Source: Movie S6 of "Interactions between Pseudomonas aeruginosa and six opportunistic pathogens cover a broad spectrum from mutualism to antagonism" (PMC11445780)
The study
The authors grow the bacterium Pseudomonas aeruginosa on agarose pads, alone or mixed 1:1 with one of six other human opportunistic pathogens, and follow single cells as they become microcolonies. They measure colony area, shape, direction of growth and layering to ask how the species affect each other.

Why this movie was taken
It is the representative co-culture of P. aeruginosa PAO1 with Staphylococcus aureus USA300. P. aeruginosa constitutively expresses GFP (green); S. aureus is untagged and seen only in phase contrast (grey). One panel overlays both channels. Cells taken from exponential phase were placed at low density on a pad of nutrient-reduced tryptic soy broth with 1.3% agarose, at 37°C, and imaged with a 60× oil objective every 5 min for about 10 h. The printed clock is h:min:s, from 00:00:00 to 09:55:00. Frames are drift-corrected, so the image may shift against black borders. Scale bar 10 µm.

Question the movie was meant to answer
How do colonies of the two species grow, change shape and position, and affect each other, if at all, when they share a surface?

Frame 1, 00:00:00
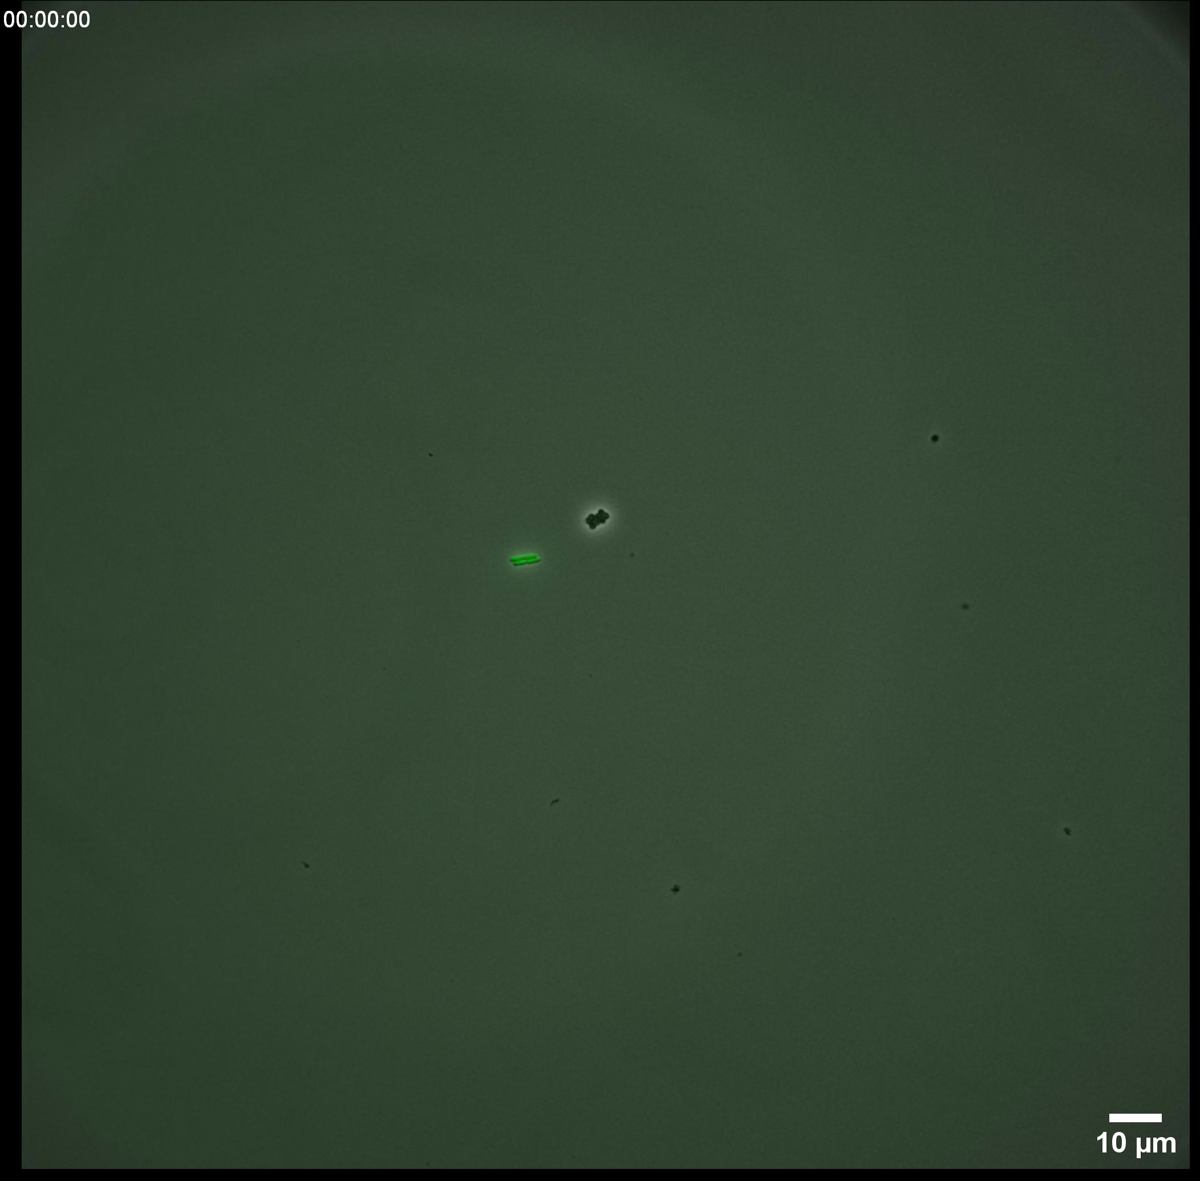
Two founders that divide in very different ways are about to share one surface. Pseudomonas aeruginosa is a Gram-negative rod that elongates along its axis and splits at mid-cell, so its daughters push each other end to end, then buckle and slide into aligned rafts. It also carries type IV pili for twitching on surfaces and is known from other work to secrete quinolones, siderophores and the staphylolytic protease LasA, which harm S. aureus (PMC11389416). Staphylococcus aureus is a non-motile Gram-positive coccus in which each division plane lies perpendicular to the previous one (PMC7427965), and its daughters stay attached, which builds compact, rounded clusters. The pad confines both to a thin layer with common nutrients, so each could affect the other by diffusing molecules, by competing for food or, later, by physical contact.

At the start, P. aeruginosa already seems to be a microcolony of four short rods: two end-to-end pairs lie side by side, about 6 µm long together, with a joint visible in the middle of each. All are bright with constitutive GFP, which marks identity rather than any response. Roughly 16 µm away, centre to centre, S. aureus sits as a tight, partly overlapping clump of about eight phase-dark, unlabelled cocci, probably recent siblings. The species do not touch, so any early influence must cross the agarose. A single frame cannot show whether either is growing yet; the scattered specks are too small to identify confidently as cells.

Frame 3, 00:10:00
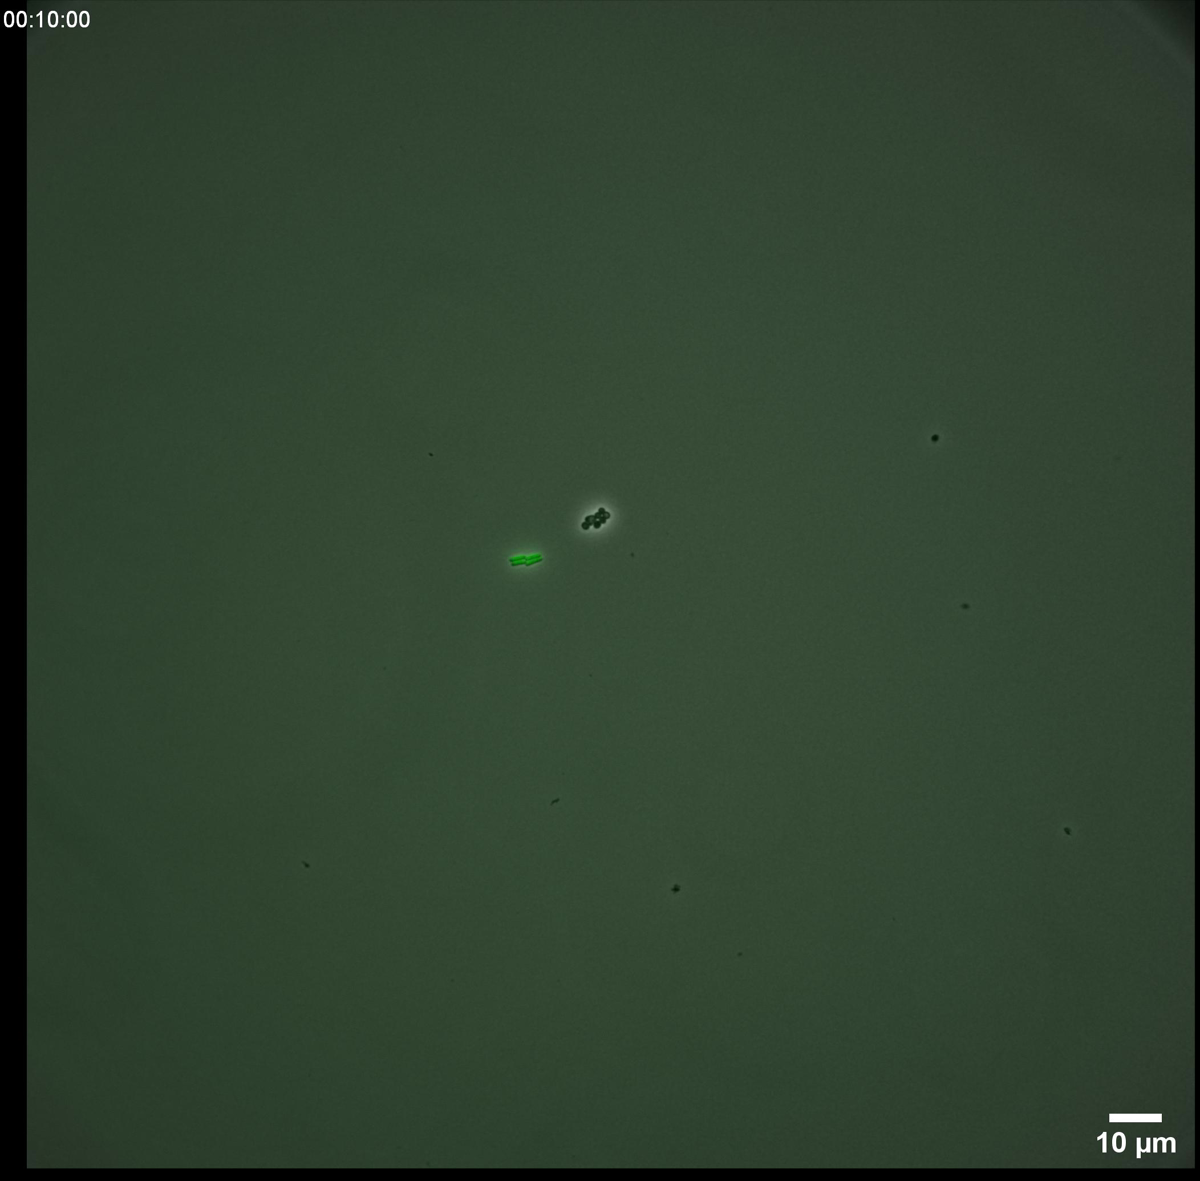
Both founders look metabolically intact but have barely begun to build colonies, as expected when ten minutes is probably less than one division cycle on this diluted broth. The two end-to-end pairs of P. aeruginosa rods now meet at a slight kink, and the group is about 0.4 µm longer. Slow elongation against the grip of the agarose could do this, since siblings that lengthen side by side must slide or bend; a small pilus-driven adjustment is also possible. The group has not travelled towards S. aureus.

The S. aureus cocci have loosened from a solid, overlapping clump into a more elongated, lobed group with individual cells easier to tell apart. One or two of them look paler, probably because they still sit above the others and out of focus. Settling onto the pad explains this spreading at least as well as growth does, so I would not count a division yet. The species remain about 16 µm apart between centres, with no visible response to each other. The scattered specks are unchanged, which favours debris over growing cells.

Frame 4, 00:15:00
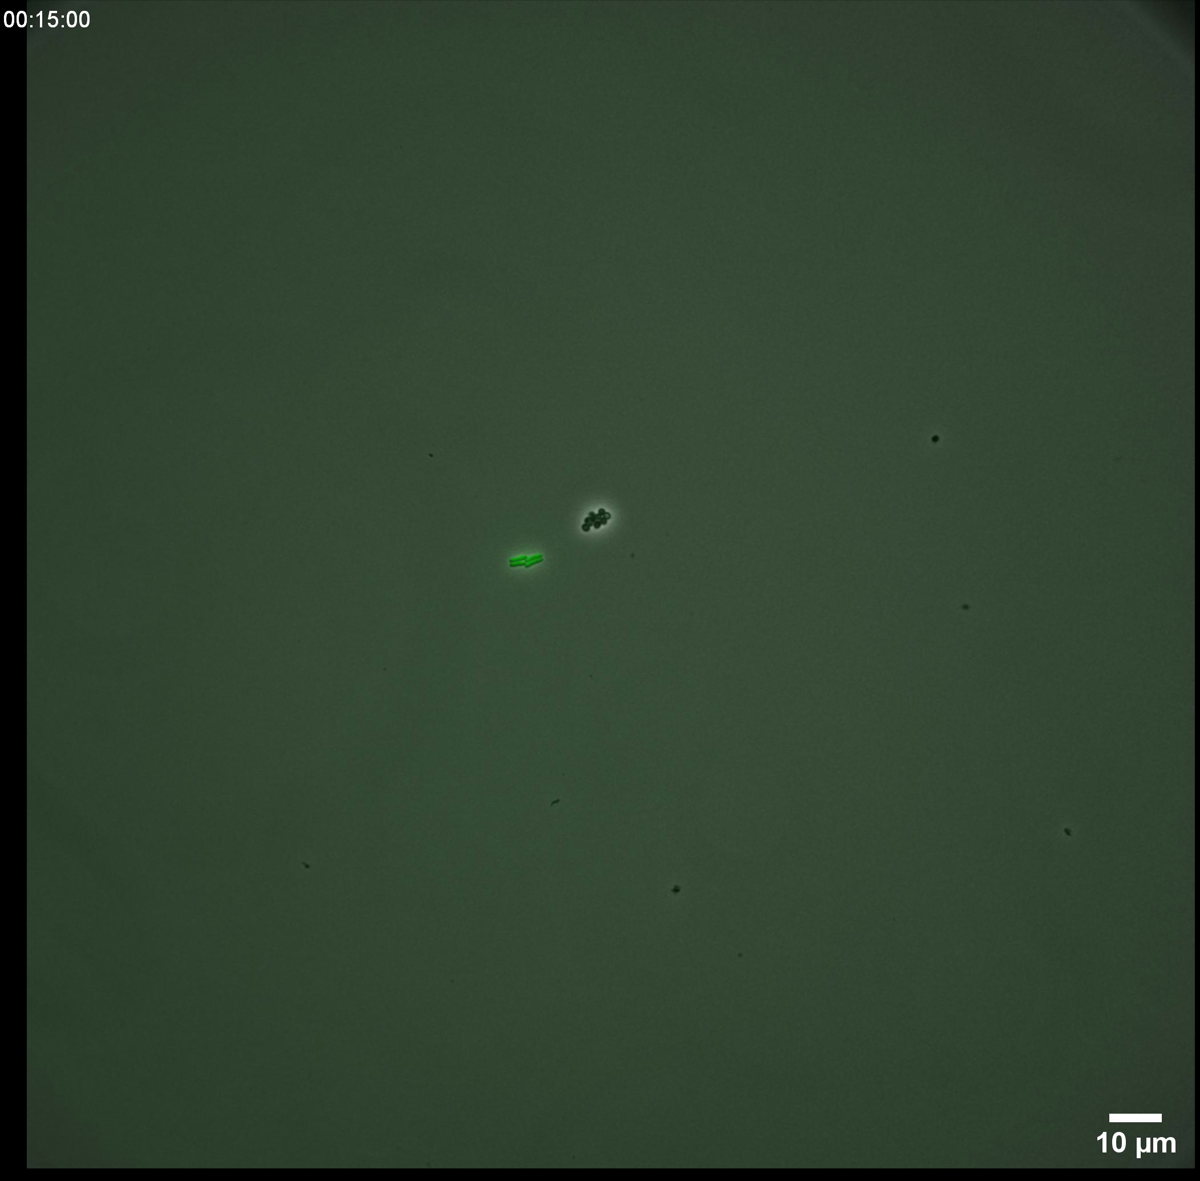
P. aeruginosa keeps its four-rod layout, with two side-by-side pairs meeting at a bend that is slightly sharper than five minutes ago, each rod about 3 µm long. That layout would follow if one ancestor divided end to end and its daughters divided again and slid alongside one another, which relieves the compression of pushing pole against pole; those divisions happened before imaging began. The group has lengthened by only a few tenths of a micrometre, which fits slow elongation but is close to measurement error.

S. aureus is a cluster of roughly seven to nine touching cocci with nearly the same footprint as before. Its cell outlines are a little clearer, perhaps as septa split, but settling and focus could do the same, so I count no new division.

The facing edges of the two species are about 10 µm apart. Secreted small molecules could cross that within minutes, yet neither species visibly moves or responds.

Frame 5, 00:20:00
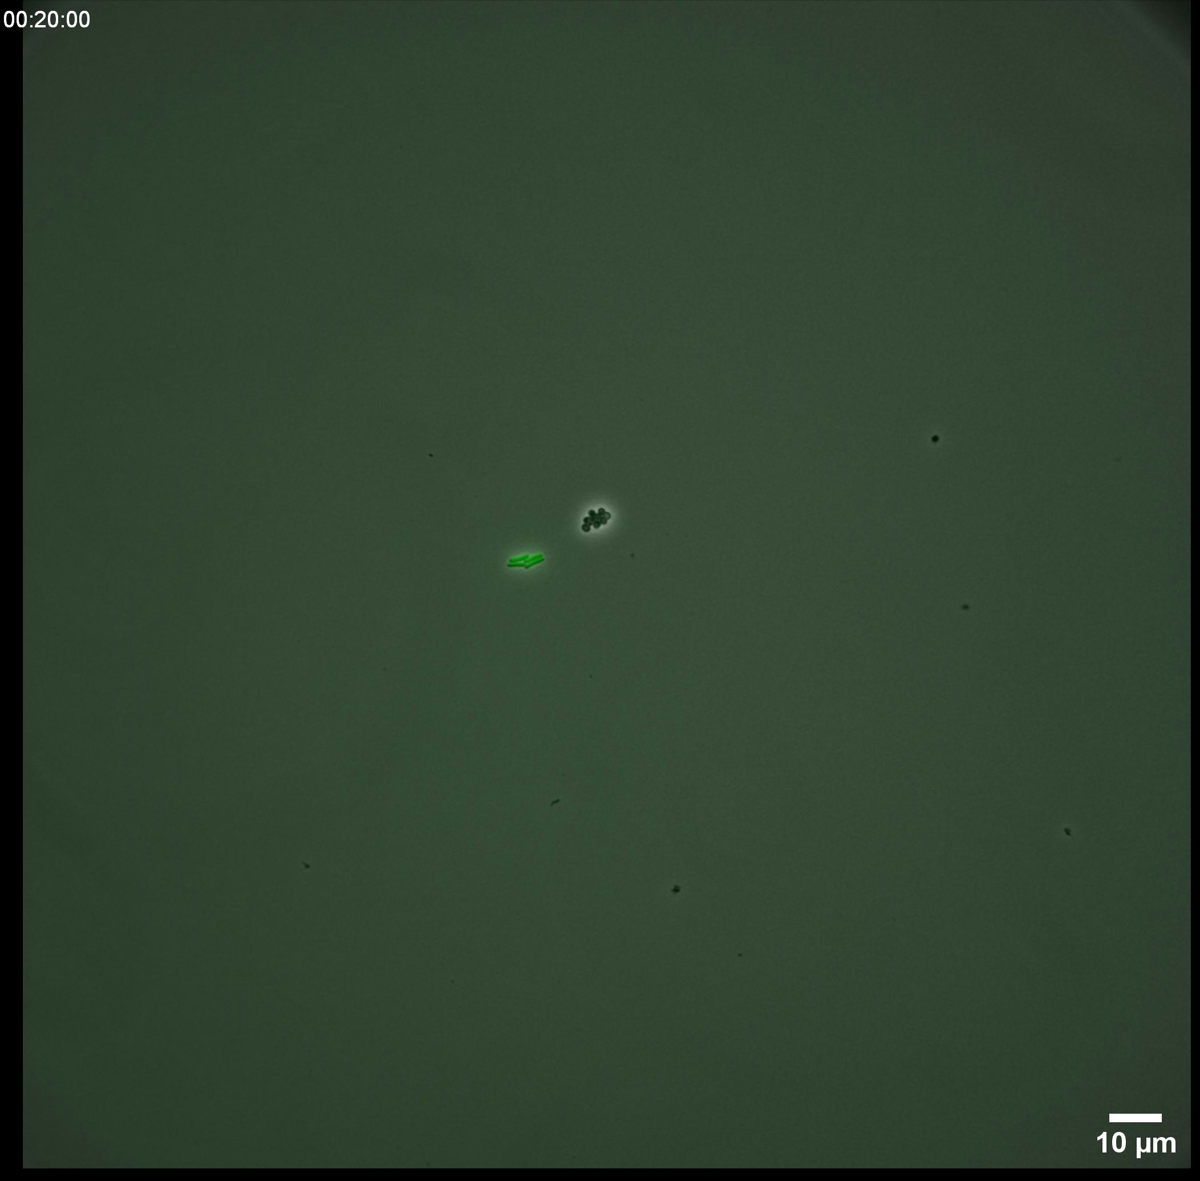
P. aeruginosa appears to be slowly elongating. The rod group now spans about 7 µm end to end, roughly half a micrometre more than five minutes ago, and its ends look more tapered, as if neighbouring rods have slid slightly along each other. Inserting new wall along the sides of the rods would produce this, because cells gripped by agarose and lying side by side relieve their lengthening by shearing. The gain is only a few pixels, but it continues the direction of the earlier small changes, which makes growth more likely than focus alone. I see no new division, and the group stays in place, so there is no sign of twitching towards S. aureus.

S. aureus keeps the same lobed cluster and footprint. Cocci can enlarge and build septa before daughters visibly separate, so this does not show that growth has stopped, and it is too early to infer inhibition by P. aeruginosa. The isolated specks remain unchanged.

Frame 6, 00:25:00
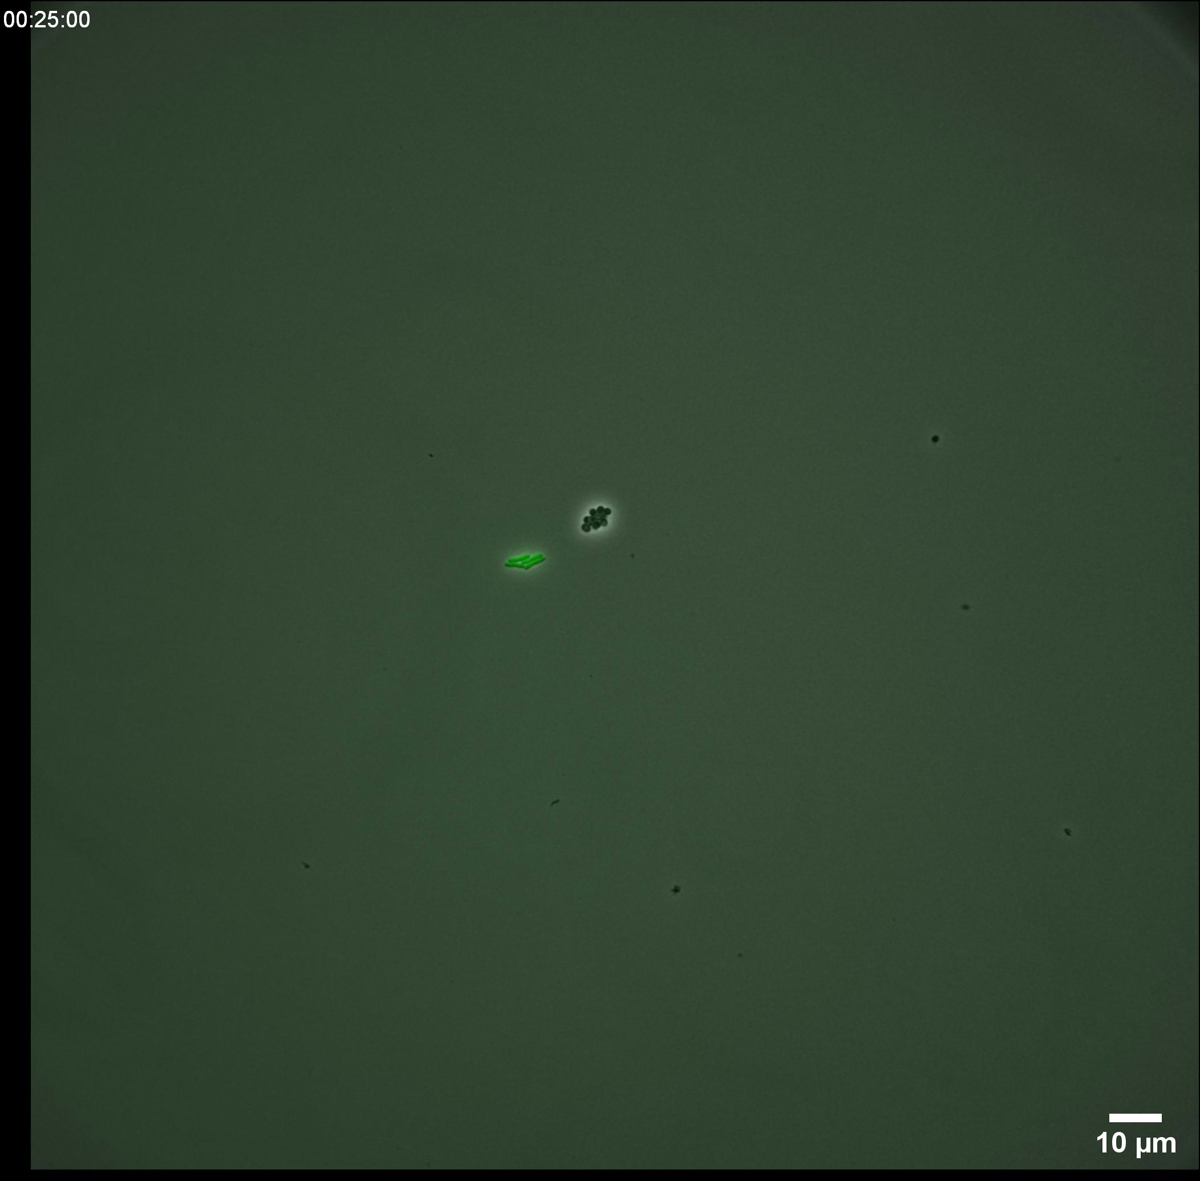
P. aeruginosa is clearly lengthening, and its rods are packing into a small raft rather than a chain. The group now spans roughly 7.6 µm, nearly a micrometre more than at 20 minutes, which is the largest gain in any five-minute interval so far and more than focus alone would give. Its stepped outline has become more spindle-like, with rods overlapping at the middle and single poles protruding at each end. Rods that elongate against the agarose and adhere side by side would slide into this arrangement, so sliding as well as growth adds to the length. I cannot resolve a new septum.

S. aureus may be starting to enlarge: the cluster looks slightly broader across its short axis and more filled in, as expected if cocci swell or split in different planes while staying attached. Settling of overlying cocci and focus could contribute, so this is tentative, but it gives no support to early inhibition.

The centres remain about 15–16 µm apart, so neither species has moved towards or away from the other. The isolated specks still do not grow.

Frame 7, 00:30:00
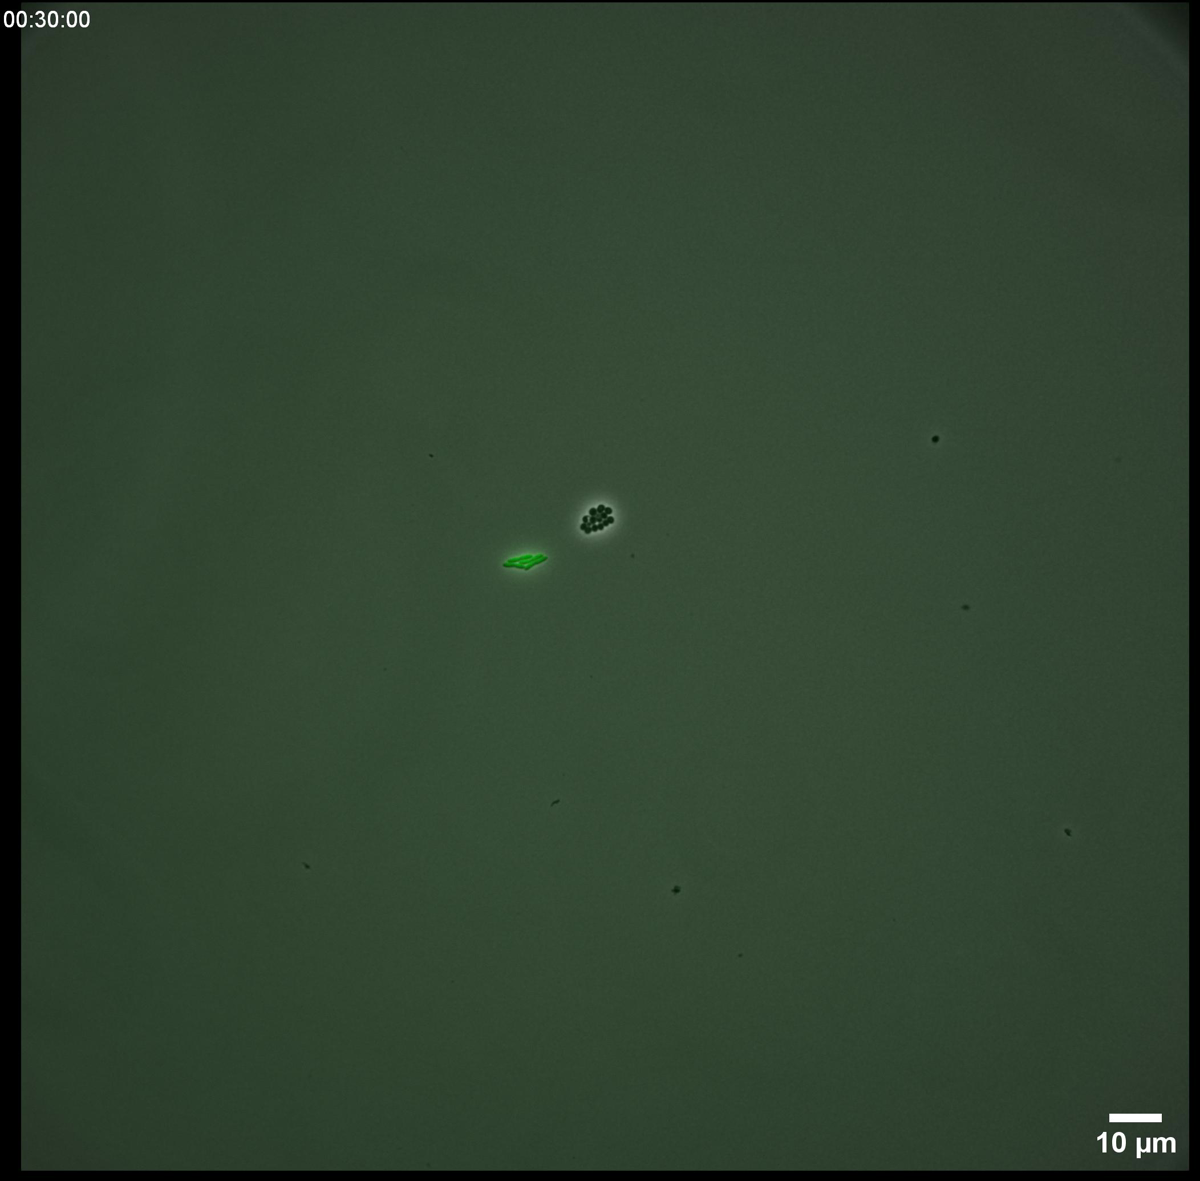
S. aureus now gives its clearest sign of growth: the cluster resolves into roughly a dozen round cocci, compared with the seven to nine I counted at 15 minutes, and it is slightly broader, about 6 µm along its long axis. Cocci that had already built septa probably split into rounded daughters that stayed attached. In other work, S. aureus daughters separate abruptly as the peripheral wall cracks, so a sudden gain in visible cells need not mean a burst of growth. Sharper focus may add to the count, but not easily to the larger footprint.

P. aeruginosa continues its steady elongation, reaching about 8.4 µm end to end. Its rods remain staggered and closely aligned, consistent with sliding as they lengthen, and I cannot identify a new division.

Both species are therefore probably growing, with no visible inhibition. Their centres stay 15–16 µm apart, so neither approaches the other, and the isolated specks still do not grow.

